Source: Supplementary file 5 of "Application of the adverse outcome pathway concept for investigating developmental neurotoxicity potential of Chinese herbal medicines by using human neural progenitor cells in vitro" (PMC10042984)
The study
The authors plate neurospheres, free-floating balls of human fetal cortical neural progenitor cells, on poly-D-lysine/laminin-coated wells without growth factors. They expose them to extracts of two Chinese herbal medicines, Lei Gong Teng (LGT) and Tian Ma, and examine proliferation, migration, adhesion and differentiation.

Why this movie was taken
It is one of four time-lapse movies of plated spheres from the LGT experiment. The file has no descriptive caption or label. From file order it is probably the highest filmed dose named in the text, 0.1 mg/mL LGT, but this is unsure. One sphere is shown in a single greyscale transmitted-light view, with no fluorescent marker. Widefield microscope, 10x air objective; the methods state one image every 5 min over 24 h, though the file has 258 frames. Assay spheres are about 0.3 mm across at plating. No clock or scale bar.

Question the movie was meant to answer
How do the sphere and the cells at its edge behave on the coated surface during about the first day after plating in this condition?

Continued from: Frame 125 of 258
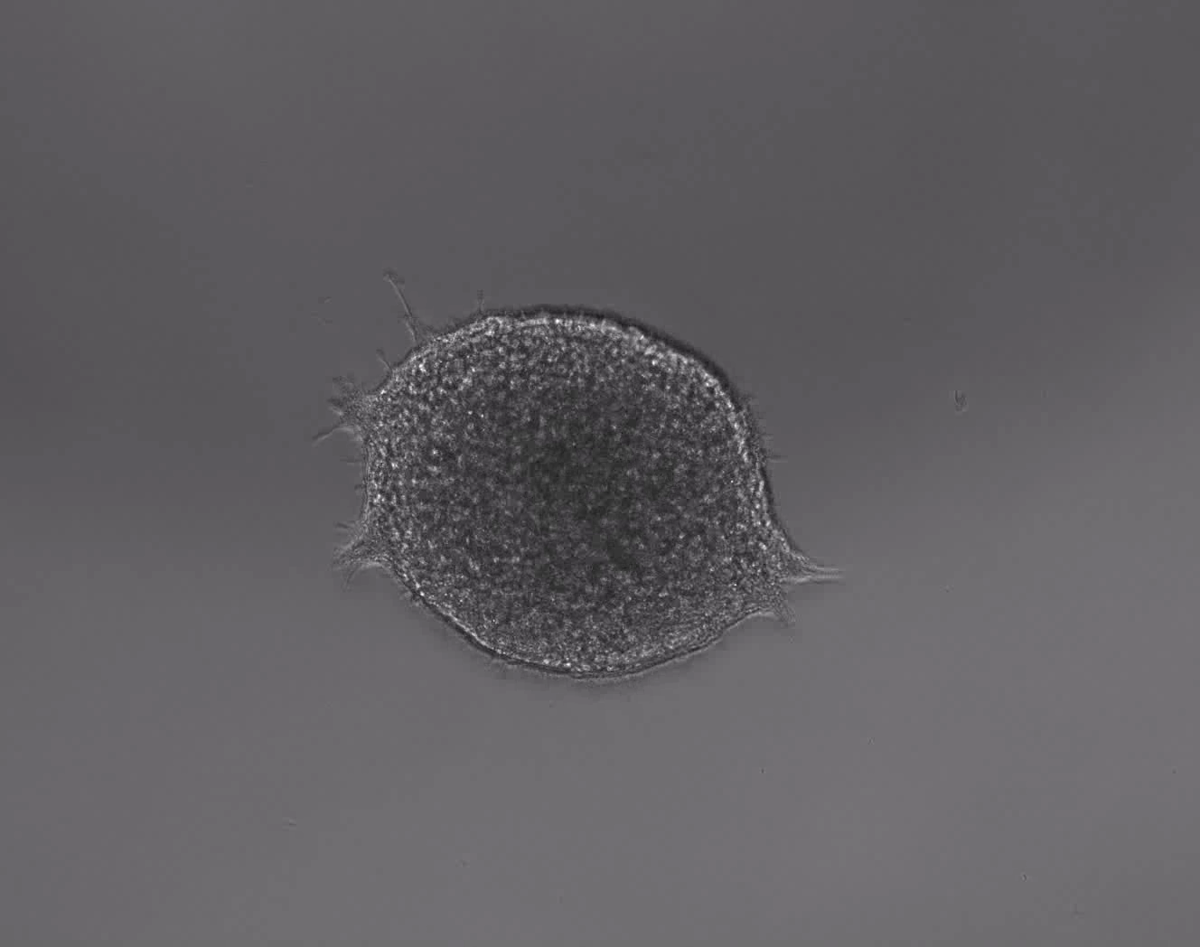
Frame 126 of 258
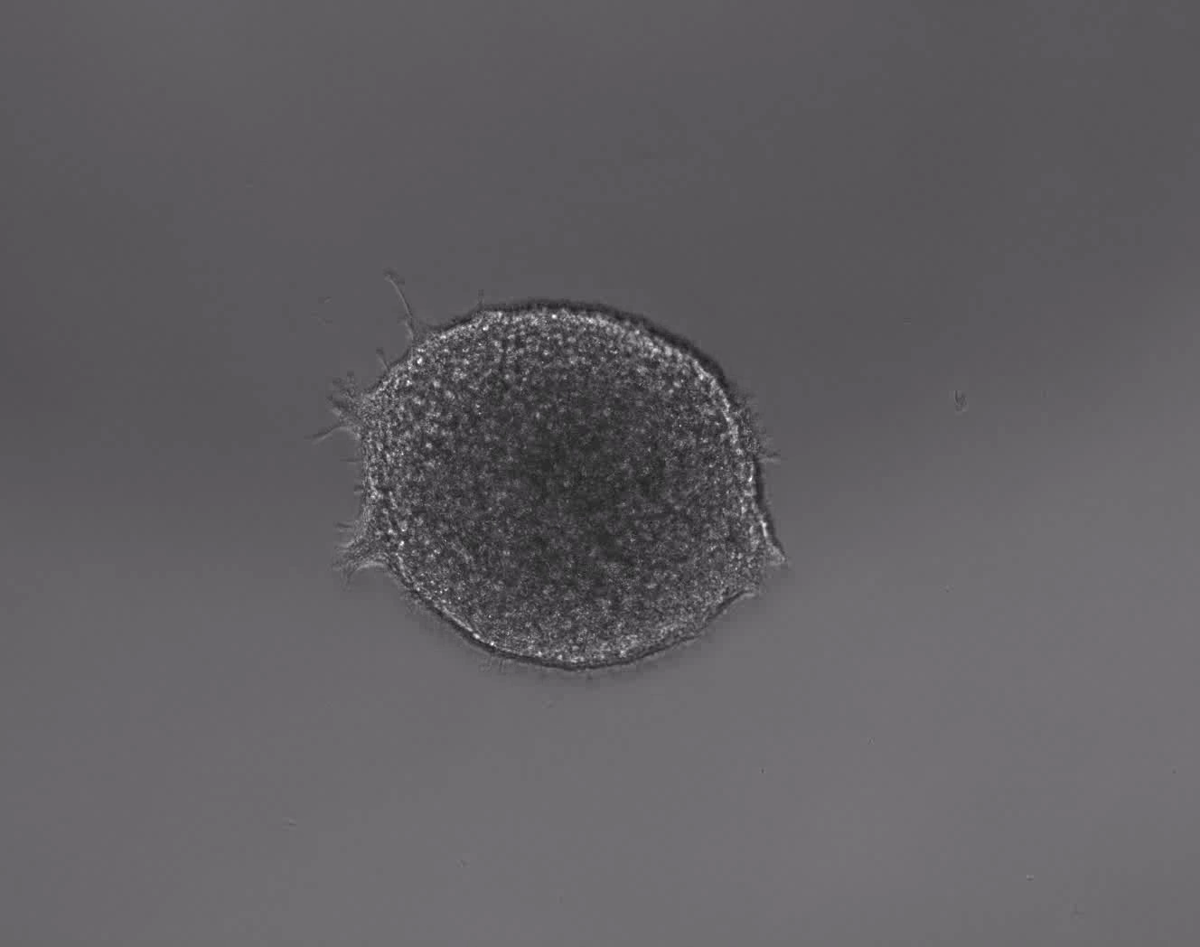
The sphere has now lost its last major anchor on the leading flank, and the stretched tissue behind it has snapped back. Within one interval (about 5 min if frames are 5 min apart), the stalk's fine processes vanish and the short fringe below them withdraws. The tapered cone collapses to a blunt nub, its tip retreating by roughly 15% of the sphere's width. So large a jump suggests elastic recoil of actomyosin-loaded tissue once its adhesions let go, rather than gradual withdrawal. No process stump is visible on the laminin, so detachment at the tips seems likelier than breakage, although thin remnants could escape notice.

The whole body also shifts slightly, upper and lower margins together, away from the lost anchor, showing that this grip had been holding the mass off balance. The opposite flank's processes keep their positions and are now the main visible tether. This supports load-shedding but does not separate an LGT effect from contractility overpowering normal contacts.

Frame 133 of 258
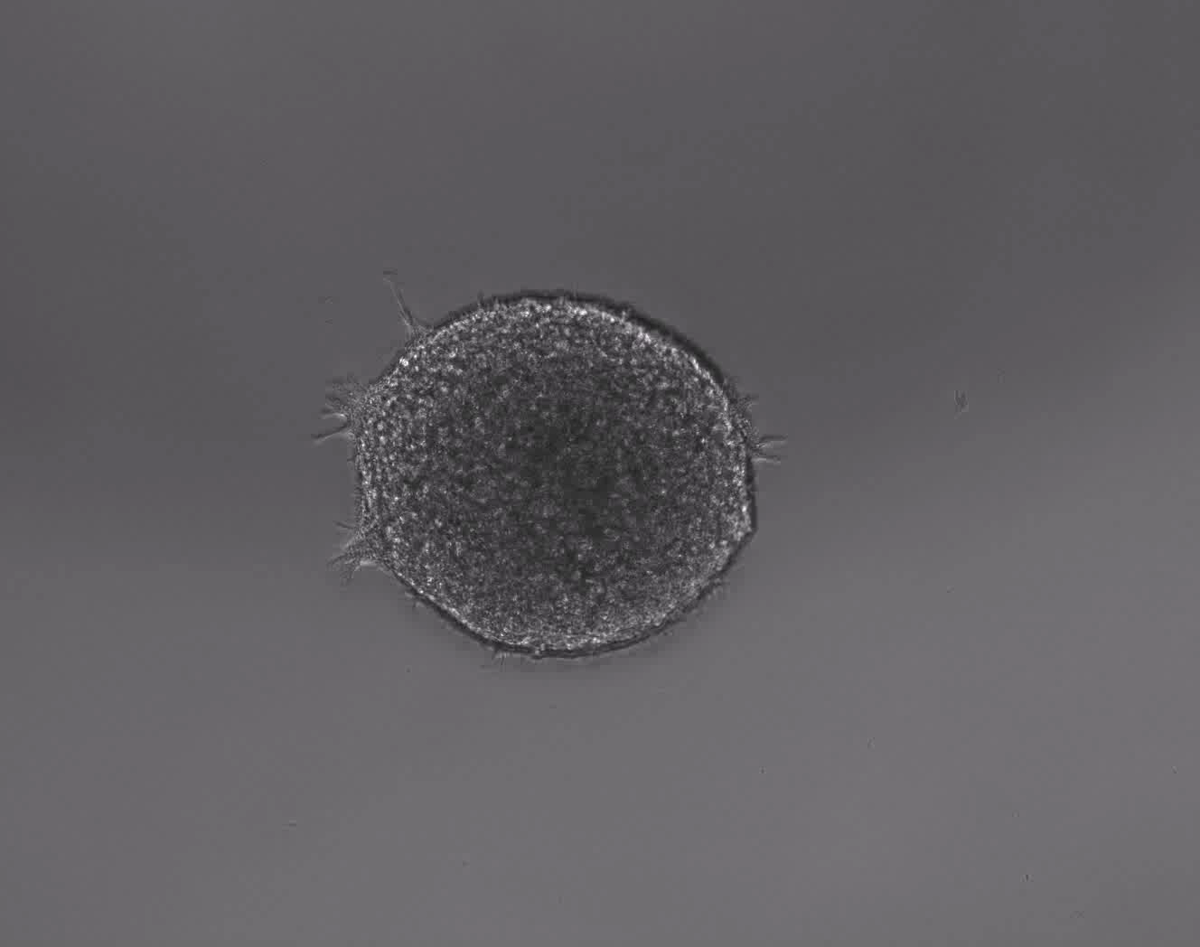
The freed flank is finishing its recoil and settling back into a round contour. The nub of the former cone flattens most in the first 5 min or so (if frames are 5 min apart), then sinks slowly over the next half hour to a faint corner. This fast-then-slow course fits elastic snap-back followed by viscous rearrangement, with cell-cell adhesion and cortical tension smoothing the tissue as they would a droplet.

The body also creeps slightly away from the lost anchor, toward the opposite flank and upper margin. The opposite flank's process tips hold their places, so those contacts still grip the laminin and support their role as the remaining main tether.

Just above the collapsed cone, rim cells build a short bristle into a splayed tuft whose tips edge outward as the margin behind retreats. Protrusion has therefore survived the detachment, and these cells may be starting to re-anchor. That argues against general loss of motility or viability at the rim, but not against LGT weakening adhesion. No cell body has migrated out.

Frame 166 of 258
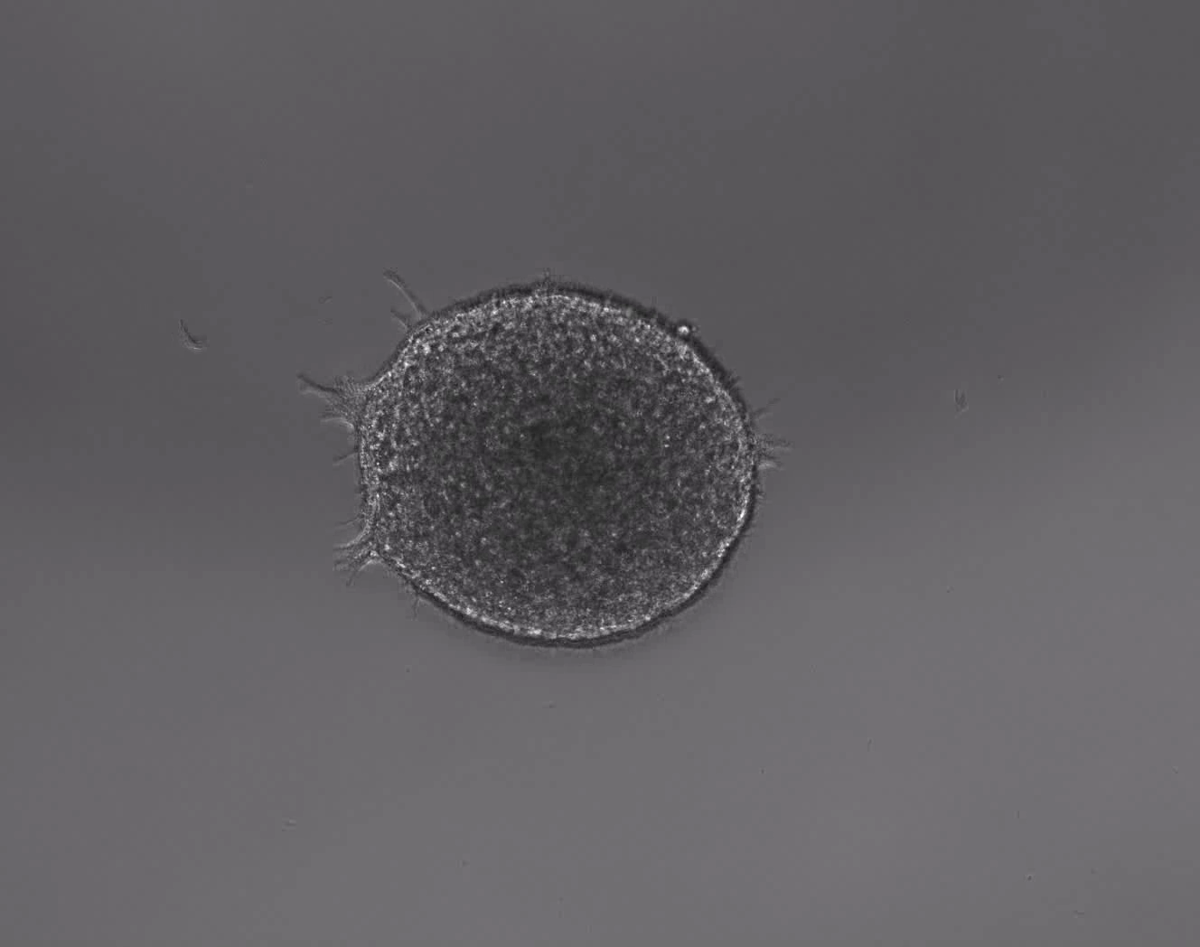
The sphere has reached a new mechanical balance, with rim cells on the surviving flank rebuilding traction while the freed side stays round. The last corner of the collapsed cone smooths away within about an hour (if frames are 5 min apart). The body creeps toward the upper margin mainly in the first half hour, then nearly stops, as expected once residual tension has relaxed.

On the opposite flank, the upper tuft gathers into a tapered corner and sends a longer process outward, and the spike above it gains a neighbour. The margins between these anchors straighten or dip slightly inward, so the contacts again seem to bear load. The new tuft on the freed flank splays and shifts its bristles, but its reach barely grows and no tissue follows, so re-anchoring has stalled there.

A small rounded body appears on the upper rim midway and persists; it could be an extruded, dying or dividing cell. Beyond the surviving flank, a curved object about a cell long enters the field and travels steadily toward the sphere, by about 2% of the sphere's starting width per interval. That is roughly 75 µm/h if the sphere was 0.3 mm across. In other work, progenitors leaving such spheres average about 20 µm/h (0.48 mm in 24 h, PMC2717141), so it may be a fast-crawling cell of another kind or a drifting fragment. It did not come from this sphere. Protrusion continues, but durable adhesion remains local and no cell body has migrated out.

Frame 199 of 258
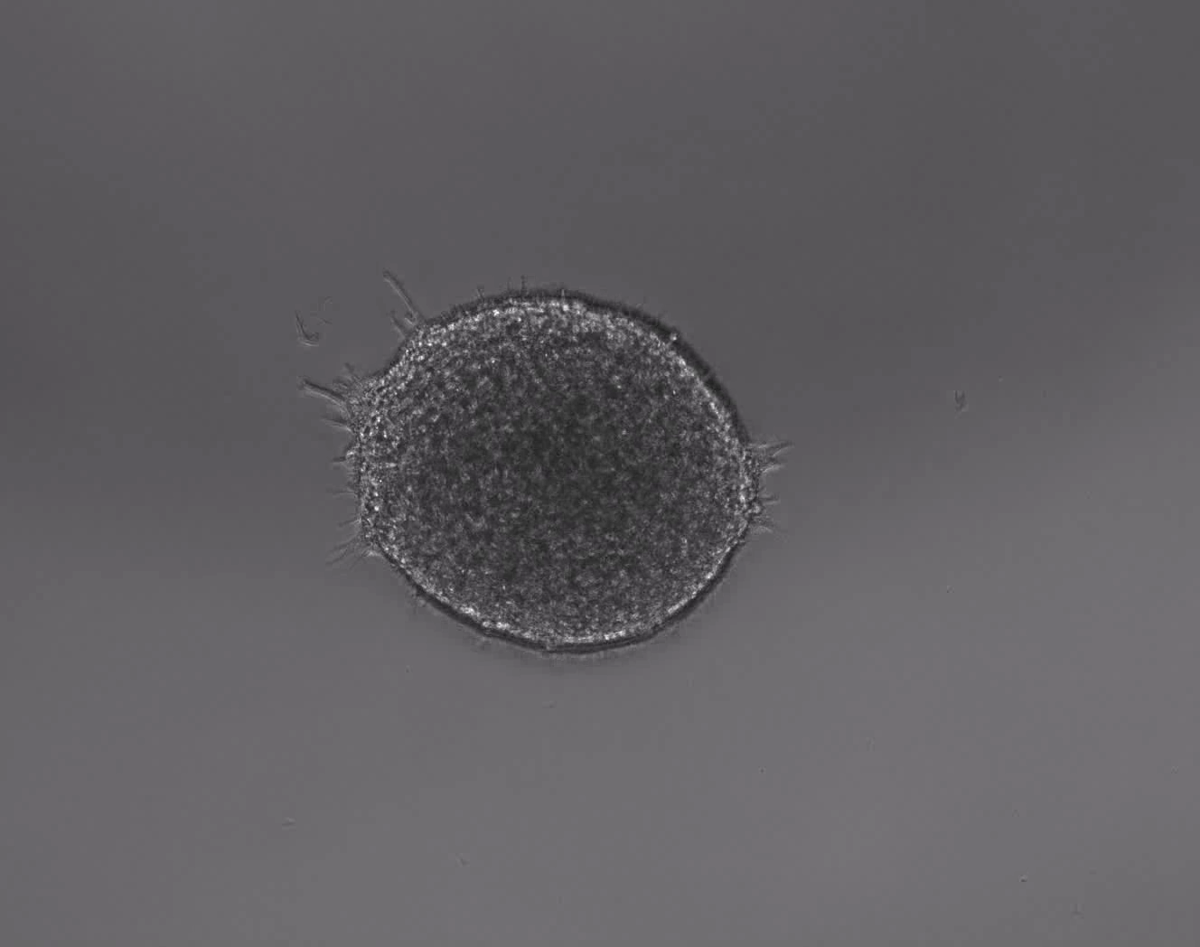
The rim progenitors are rebuilding grip on both flanks, and the freed side is now beginning to re-anchor. Over about 2.75 h, if frames are 5 min apart, its tuft thickens, the tissue behind it draws into a small corner, and a second group of processes appears just below in the last half hour or so. The margin above the tuft straightens and sinks inward, suggesting renewed traction.

On the surviving flank, the longest process tips barely advance, but tissue fills the hollows between tufts and partly engulfs the lower tuft's base. This could be collective spreading along held contacts, or local relaxation of tension.

The rounded body on the upper rim disappears early. The curved object beyond the surviving flank keeps approaching for about 2 h, then stops about a cell length short of the longest processes and stays put. It could be a cell that has settled or a fragment that has stuck, but it is not outgrowth. Still no cell body has clearly migrated out, so protrusion and adhesion continue without established migration.

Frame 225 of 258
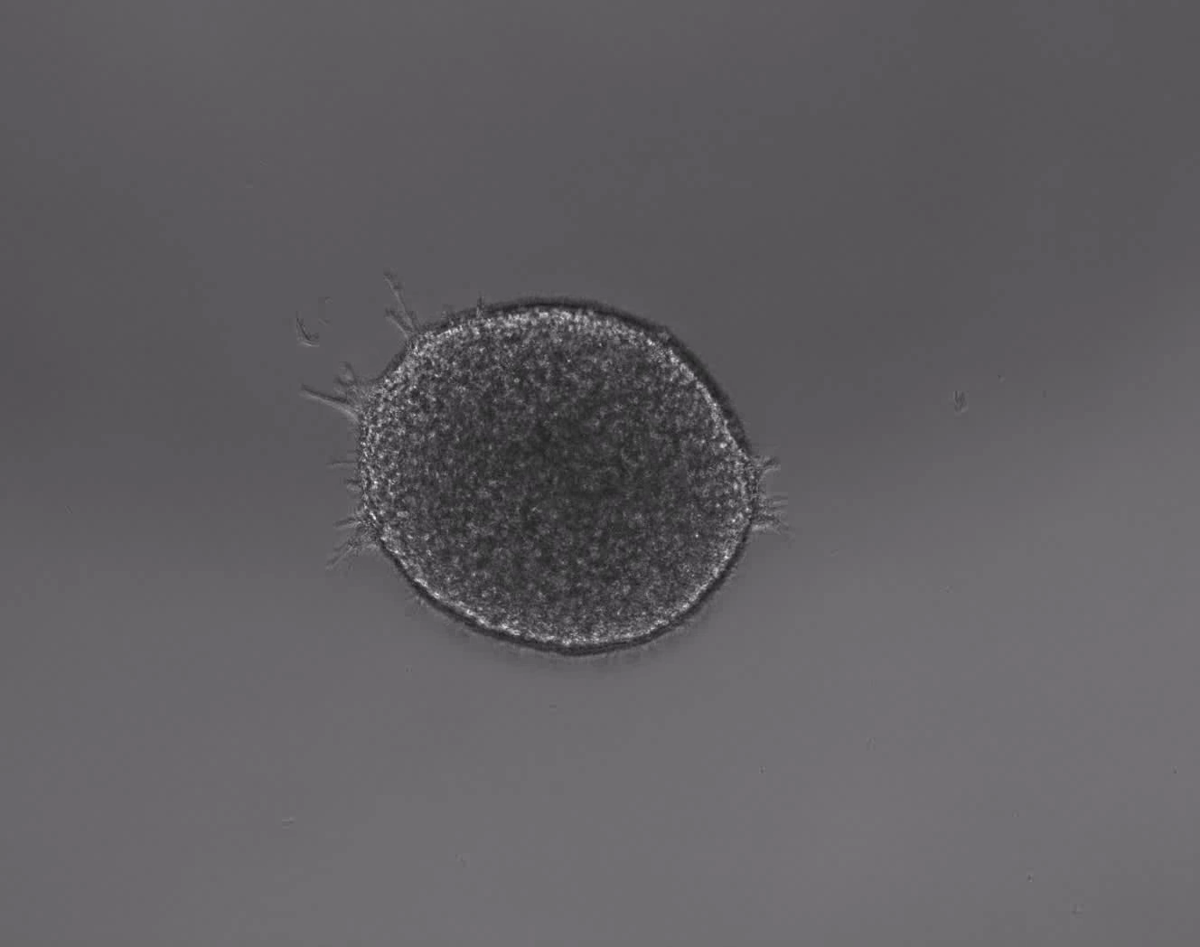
The sphere is losing ground again on its surviving flank, where tissue slips back toward a round contour while many of its processes stay attached. Over about 2 h, if frames are 5 min apart, the flank changes little at first. In roughly the last 45 min its corner behind the main tuft flattens, the hollow above it fills, and the granular fringe gives way to a smoother rim. The longest tips barely move, so their bases emerge as bare stalks. Here the cell bodies seem to be withdrawing from held contacts, probably because tissue tension and cohesion outweigh forward traction. This favours relaxation over the collective spreading I considered earlier.

On the re-anchoring flank, the upper tuft shortens while the lower one becomes more distinct, so grip is being exchanged rather than expanded. The top margin also sinks slightly and loses most of its bristles. Protrusions still turn over, but they do not yield lasting spreading or visible cell-body migration. Sister spheres of the same experiment keep their outgrowth at this stage, so an LGT effect is plausible, but with unlabelled doses it remains unproven.

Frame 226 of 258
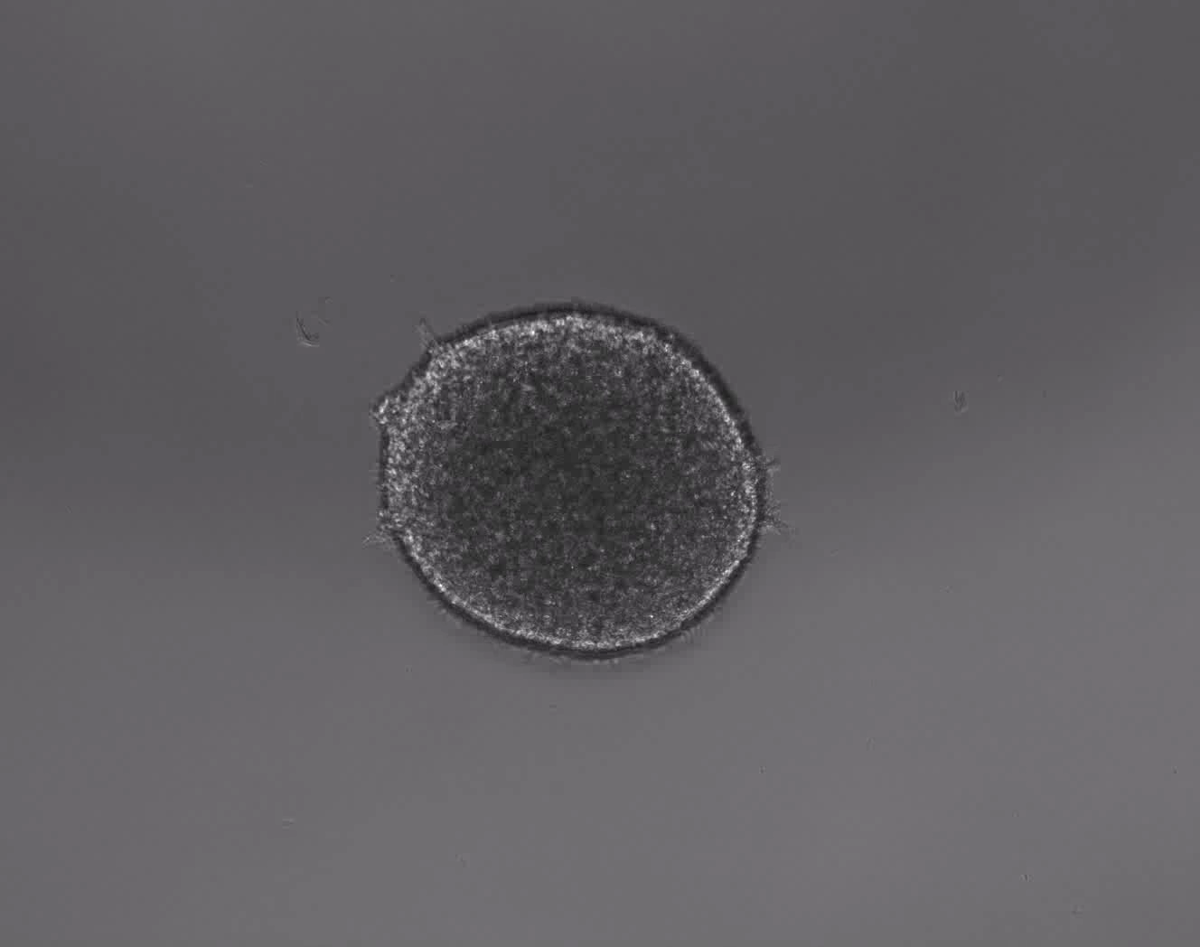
The sphere has now lost its main tether on the flank that had survived, and the stretched tissue there has snapped back, repeating on the opposite side the earlier collapse of the leading cone. Within one interval (about 5 min if frames are 5 min apart), the long processes disappear or shorten sharply and that margin retreats by about 7% of the sphere's width, leaving a blunt nub where the main tuft was rooted. The bare stalks seen just before were therefore probably contacts under rising load, with tissue contraction outpulling integrin-laminin grip.

No obvious stumps remain on the laminin, favouring release at the tips. A lone object lying next to this flank stays put, so a jolt to the dish is unlikely. The opposite margin advances only about a quarter as far, partly covering its tufts while their tips hold, so the body mainly shortens and shifts only a little toward its remaining grip. The darker core and thicker dark rim fit rounding up, though focus may contribute. Durable adhesion again fails, but an LGT cause remains unproven.

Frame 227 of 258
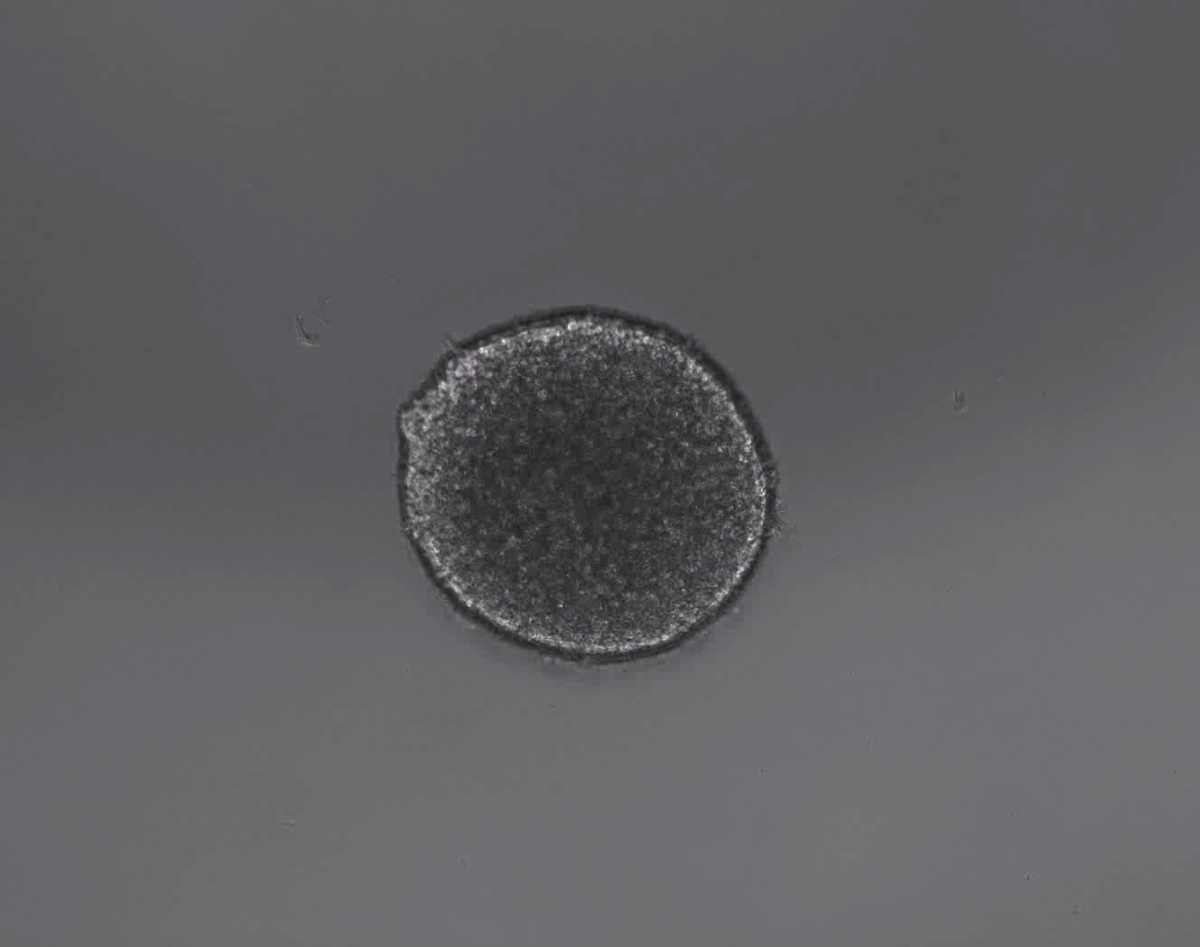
The flank that let go one frame earlier is now losing its remaining anchors, so its collapse comes in two quick steps rather than one. In about 5 min (if frames are 5 min apart), the lower tuft disappears, the upper spike shrinks to a stub that has moved inward with the rim, and the nub sinks to a low corner. The margin retreats by roughly another 5% of the sphere's width. These weaker contacts probably inherited the load when the main tether failed, which again fits load-shedding, although continuing viscous recoil may add to the retreat.

The opposite margin moves outward about half as far and covers most of its tufts, leaving only short tips of the lower one. The body therefore both shortens and slides toward that side, while lone objects on the laminin stay put. Tissue cohesion and contractility remain intact, but almost no visible anchor is left. The advancing margin reflects displacement and rounding, not migration.

